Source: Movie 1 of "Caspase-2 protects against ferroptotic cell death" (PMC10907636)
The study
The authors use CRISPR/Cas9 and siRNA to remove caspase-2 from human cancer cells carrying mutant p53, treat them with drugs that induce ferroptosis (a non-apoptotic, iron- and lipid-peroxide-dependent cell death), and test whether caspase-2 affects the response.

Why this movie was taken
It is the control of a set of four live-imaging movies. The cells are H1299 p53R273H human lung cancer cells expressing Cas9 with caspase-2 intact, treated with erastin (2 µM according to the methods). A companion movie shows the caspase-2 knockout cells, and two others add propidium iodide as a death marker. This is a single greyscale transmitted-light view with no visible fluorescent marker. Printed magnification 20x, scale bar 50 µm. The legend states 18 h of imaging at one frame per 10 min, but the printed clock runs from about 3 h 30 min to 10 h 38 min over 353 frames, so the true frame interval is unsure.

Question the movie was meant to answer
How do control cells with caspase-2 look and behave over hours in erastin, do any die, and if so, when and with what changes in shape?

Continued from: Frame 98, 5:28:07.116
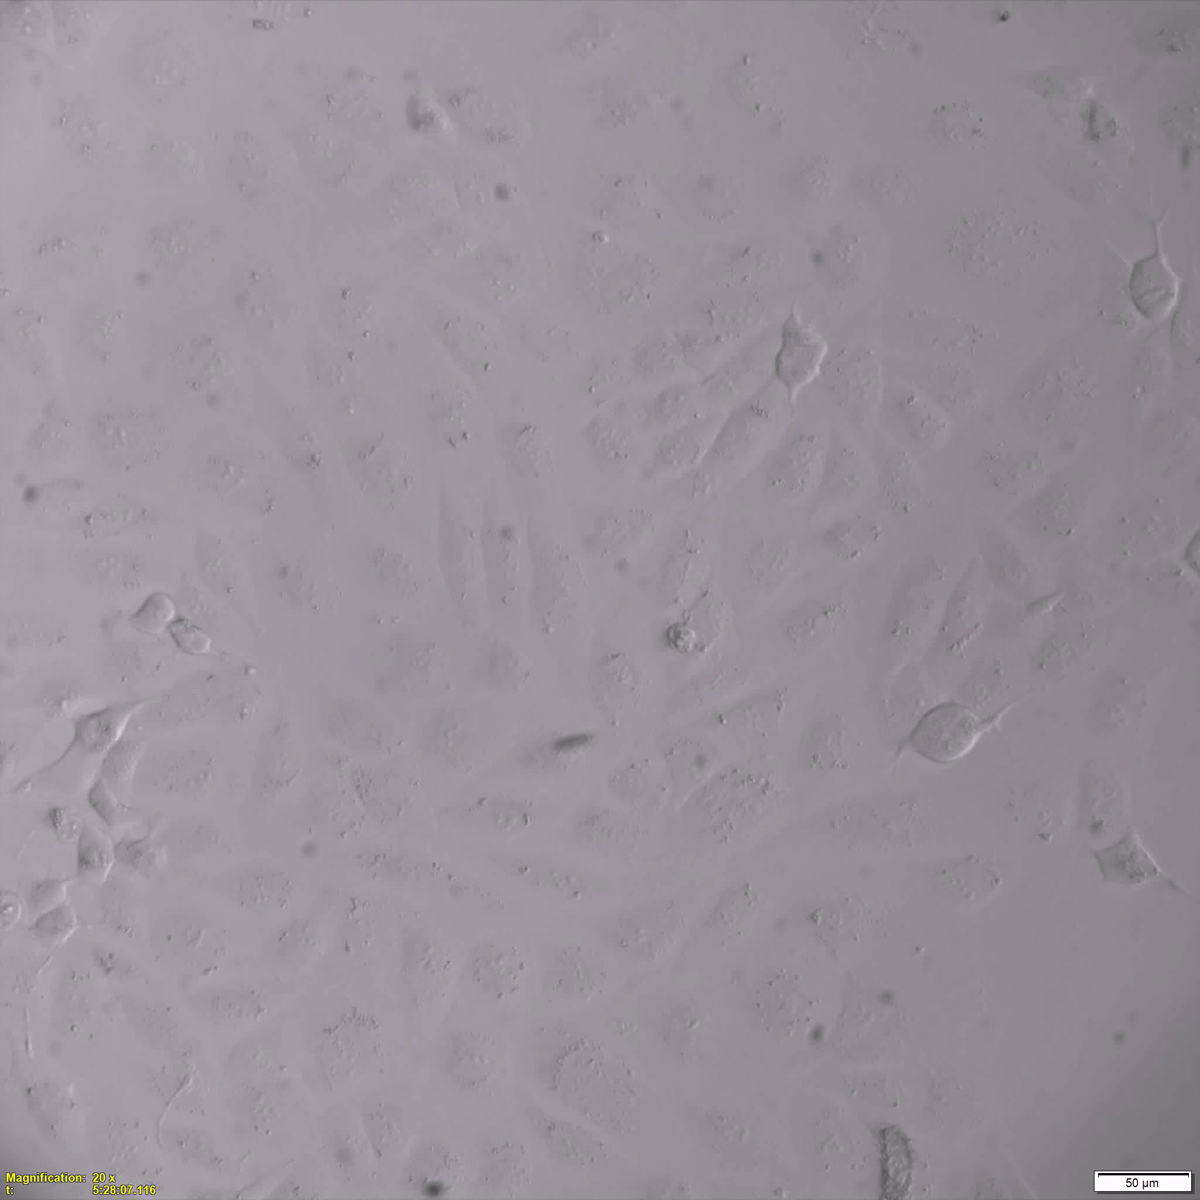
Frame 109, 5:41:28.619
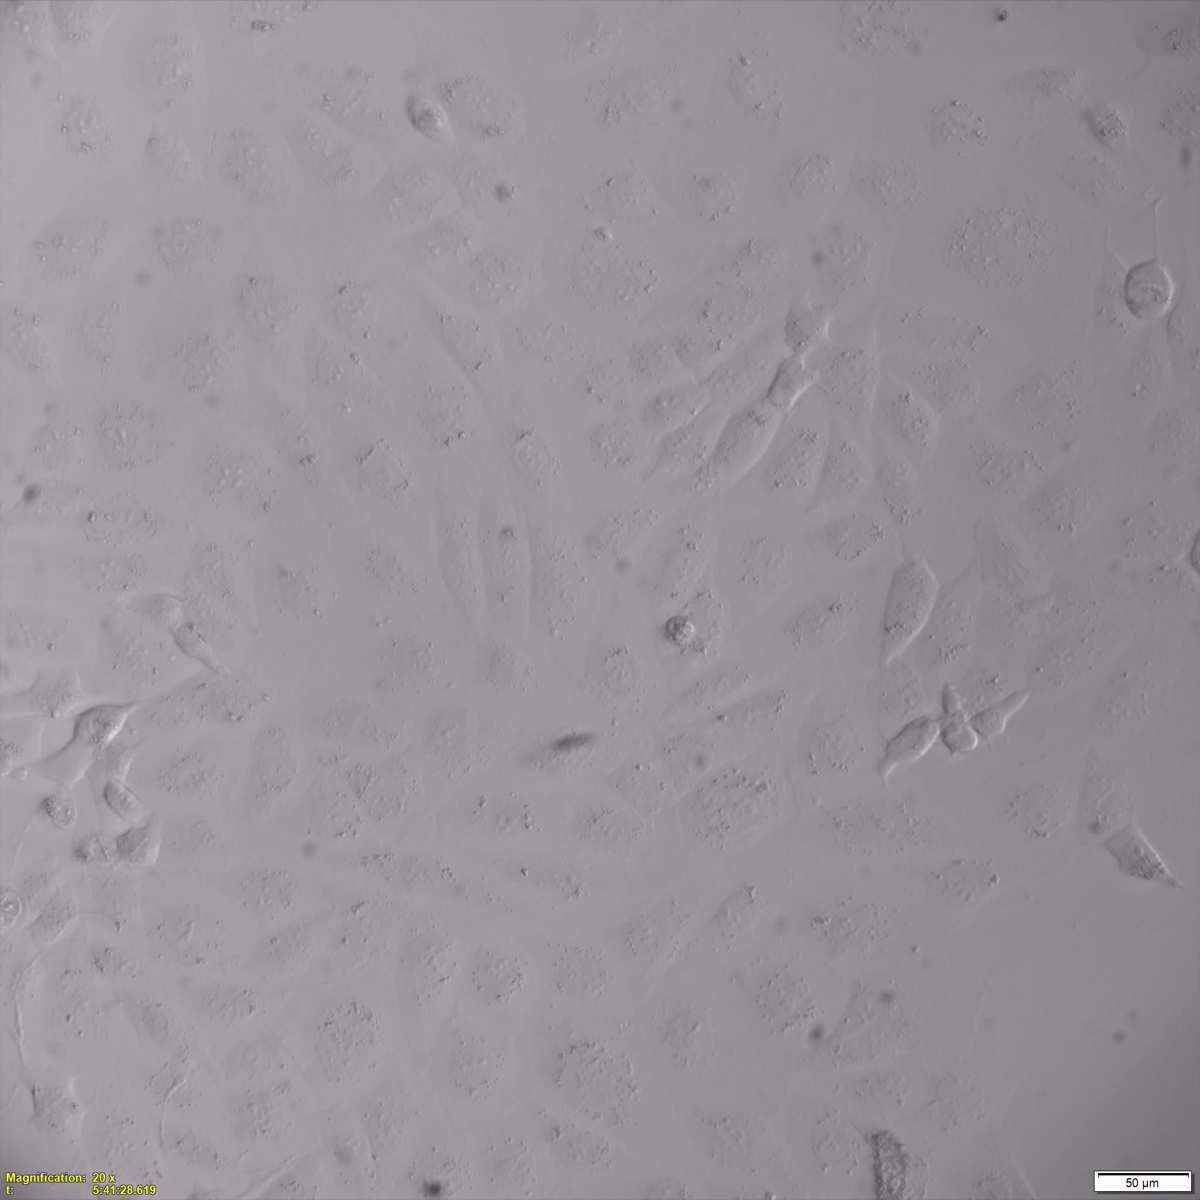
The large lower-right cell finally leaves mitosis, but it splits abnormally. Within about four minutes its rounded body furrows into four lobes, two of which lengthen outward as spindle-shaped daughters while two small ones stay wedged between them. After its branched chromosome plate, this is multipolar cleavage, probably from extra centrosomes in an enlarged, perhaps polyploid cell. Loss of p53 function makes such divisions commoner in other cells (PMC3208627). Elsewhere, extra centrosomes activate caspase-2 through the PIDDosome, which cleaves MDM2 and stabilises wild-type p53 (PMC5287111); p53R273H would be expected to blunt that response.

In the left cluster, a second probable death follows. An angular cell rounds and swells slightly, then collapses at about 5:35 within one or two minutes into a granular body beside its intact neighbour. This again fits membrane failure after swelling, and both deaths lie in the same small patch where cells had retracted.

The furrowing cell right of and above the centre completes its division into two daughters, which then lengthen. The neighbour in line with them thickens, as does a flat cell above the multipolar one, through mitotic entry or retraction. The far-right cell rounds further around its bar but remains undivided.

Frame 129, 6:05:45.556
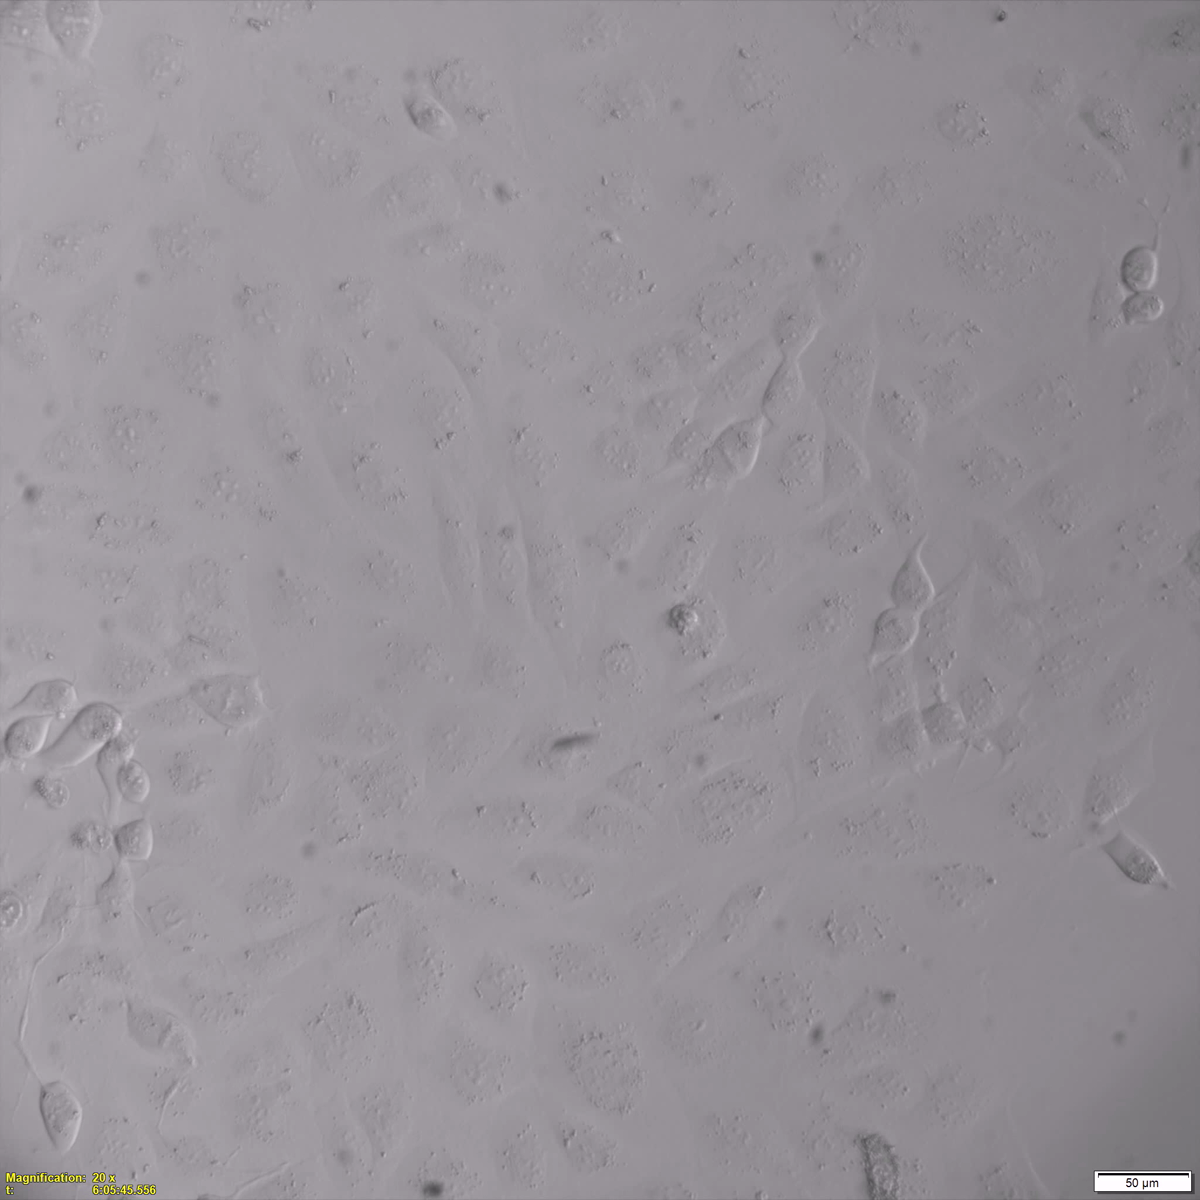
The layer keeps dividing, while rounding and retraction spread through the loose cluster at the left. Near the end of these 24 minutes the far-right cell, long rounded, furrows into two daughters, so it was slow rather than arrested. The thickened cell above the multipolar one also cleaves, settling my earlier doubt in favour of mitosis. The thick neighbour in line with the recent pair now shows a bar of its own.

The multipolar cell's outer daughters flatten and respread, and its two small lobes merge into one compact body. One lobe was probably a bleb, or the two fused, leaving perhaps three daughters, likely with uneven chromosome sets. They show that abnormal division is not immediately lethal here.

In the left cluster, the two collapsed cells persist as granular remnants. Around them several cells draw into smooth pear shapes on thin tethers, and another rounds at the lower left. Beside the cluster, a flat cell thickens around a central mass, suggesting mitotic entry. Some pear-shaped cells may also be entering mitosis; loss of adhesion under erastin, close to cells that have already failed, is the likelier alternative. No further cell collapses in this interval.

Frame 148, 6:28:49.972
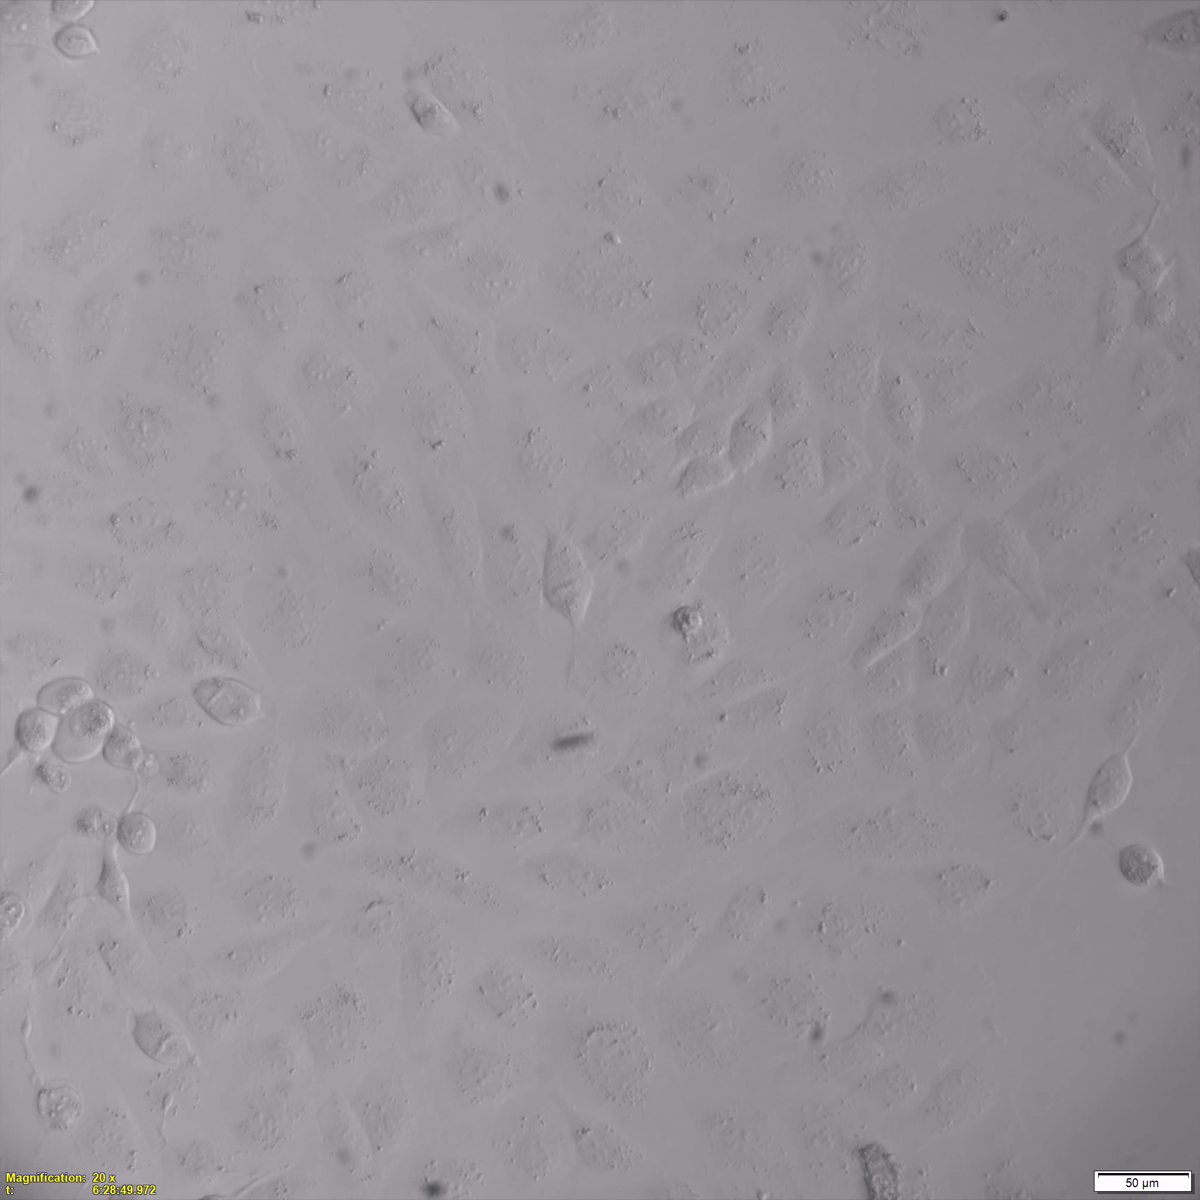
Probable ferroptotic death widens in and around the left cluster, while the rest of the layer keeps dividing. Several pear-shaped cells become smooth, nearly spherical bodies, and the largest raises a broad clear envelope with its granules pushed to one side. That is more than lost adhesion: it suggests swelling, as expected when peroxidised membranes leak ions and water. Late in the interval, one small round cell at the cluster's edge swells and then collapses into a rough granular body, and the pear-shaped cell at the lower left turns into a granular sphere and starts to shrink. Both are probably losing their membranes, though propidium iodide would be needed to confirm it.

At the sparse edge, the granular cell contracts into a ball and its neighbour draws into a spindle.

Elsewhere, the cell in line with the earlier pair divides at about 6:14, a top-left corner cell splits, and other recent pairs flatten and readhere. A flat cell near the centre rises into a spindle with a metaphase bar. The thickened cell beside the cluster instead carries a three-armed chromosome plate, suggesting another multipolar spindle. Damage is therefore patchy, perhaps reflecting unequal glutathione reserves.

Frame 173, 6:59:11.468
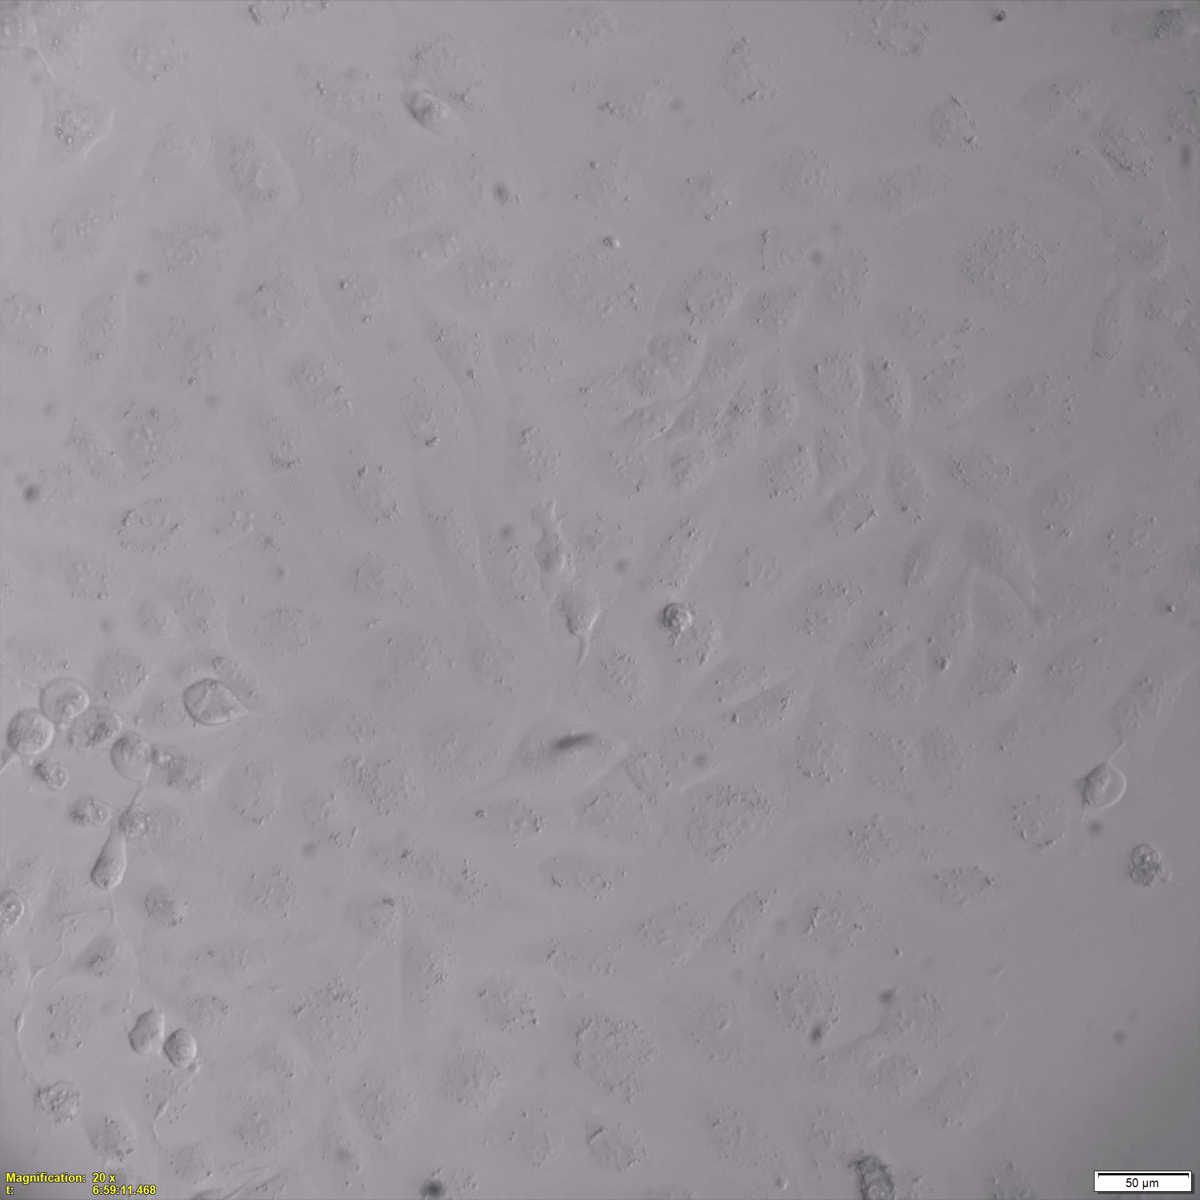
Probable ferroptotic death speeds up, because three smooth, rounded cells abruptly turn granular within about ten minutes and none recovers. The isolated ball at the sparse edge roughens first, by about 6:37. In the left cluster, the largest sphere, whose clear envelope has widened around its granules, loses it at about 6:40 and leaves a rough body, and at about 6:46 the round cell below it bubbles and slumps into a faint granular remnant. A swollen cell losing its taut outline at this speed fits membrane rupture after lipid peroxidation, although the sequence alone cannot exclude another lytic death. Since the sparse-edge cell fails on the far side of the layer, contact with a dying neighbour is not required. Its spindle-shaped neighbour shortens and rounds, perhaps entering the same path.

Several smooth cluster cells persist, so rounding precedes collapse by a variable time.

Most of the layer remains intact and spread. The central spindle-shaped cell and the barred lower-left cell both cleave. The mitotic cell beside the cluster stays undivided after 30 minutes with its three-armed plate still visible, probably held while its chromosomes fail to reach a normal bipolar arrangement.

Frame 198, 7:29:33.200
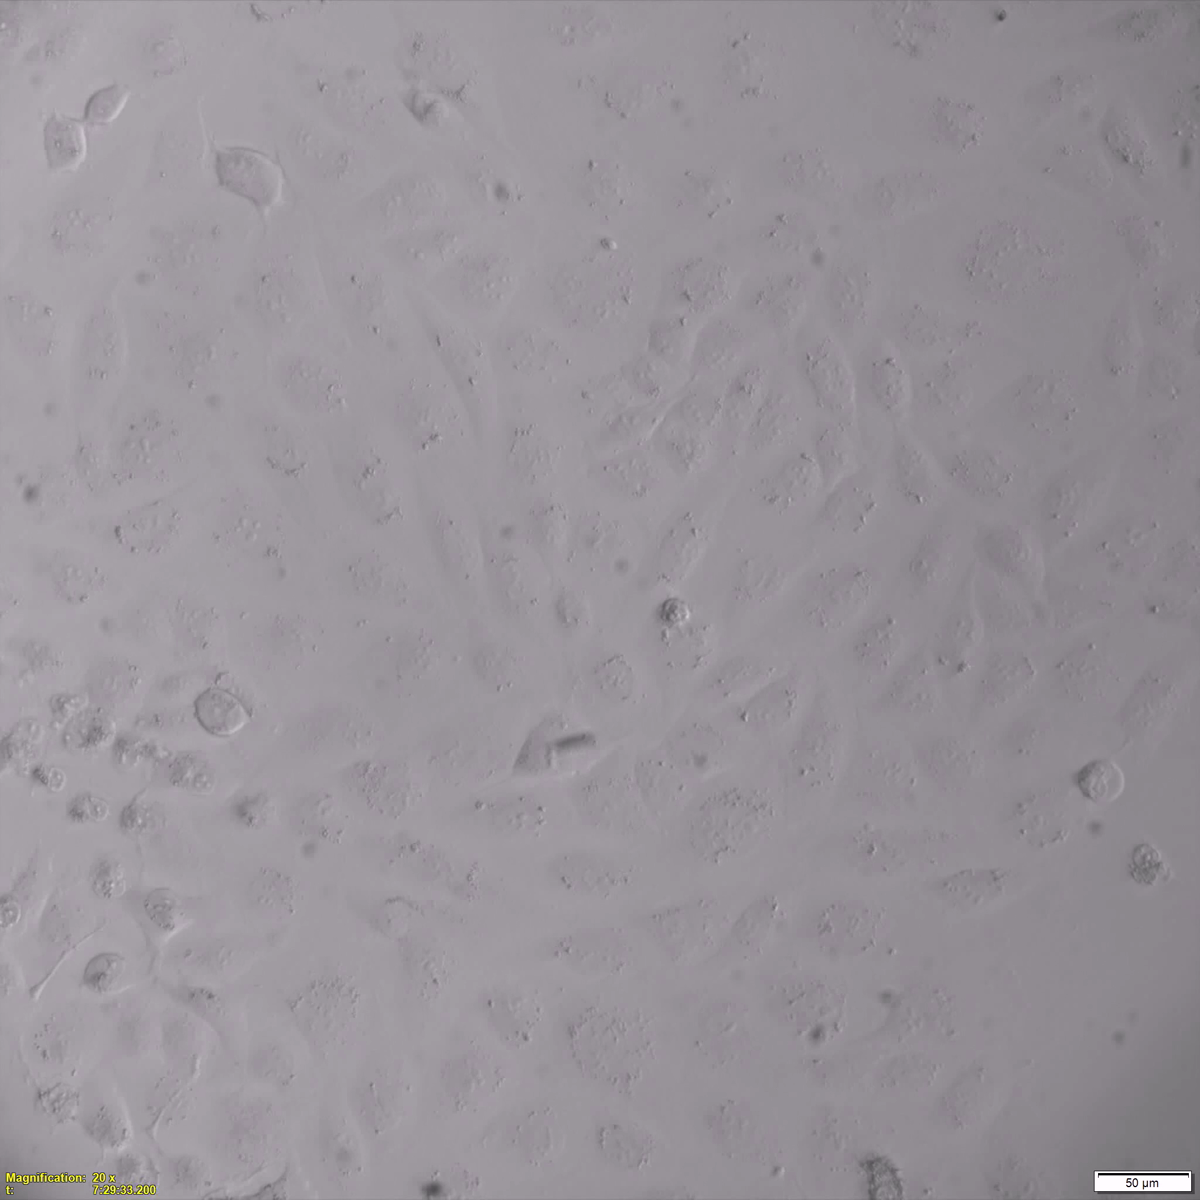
Probable ferroptotic death now moves through the left cluster, and each of these cells rounds slowly and then collapses abruptly. The upper sphere turns granular first, then the cell below and to its right. The long-tethered pear-shaped cell draws in its tether, becomes a sphere and collapses within minutes; the last large sphere at the far left also becomes rough. This supports loss of adhesion and swelling before membrane failure, though propidium iodide would be needed to confirm it. The staggered order could reflect unequal antioxidant reserves or peroxidation spreading between neighbours. Flat cells beside and below the cluster are now contracting, and the sparse-edge spindle cell has become an uncollapsed sphere.

Most of the layer remains healthy. The lower-left and central daughter pairs flatten, and a cell at the upper left divides while its neighbour thickens, perhaps entering mitosis. A flat cell just left of and below the centre contracts around a straight bar, so it too has reached metaphase. The mitotic cell beside the cluster grows rounder but still does not divide after an hour, and its plate becomes harder to see, so its mitosis is clearly delayed.

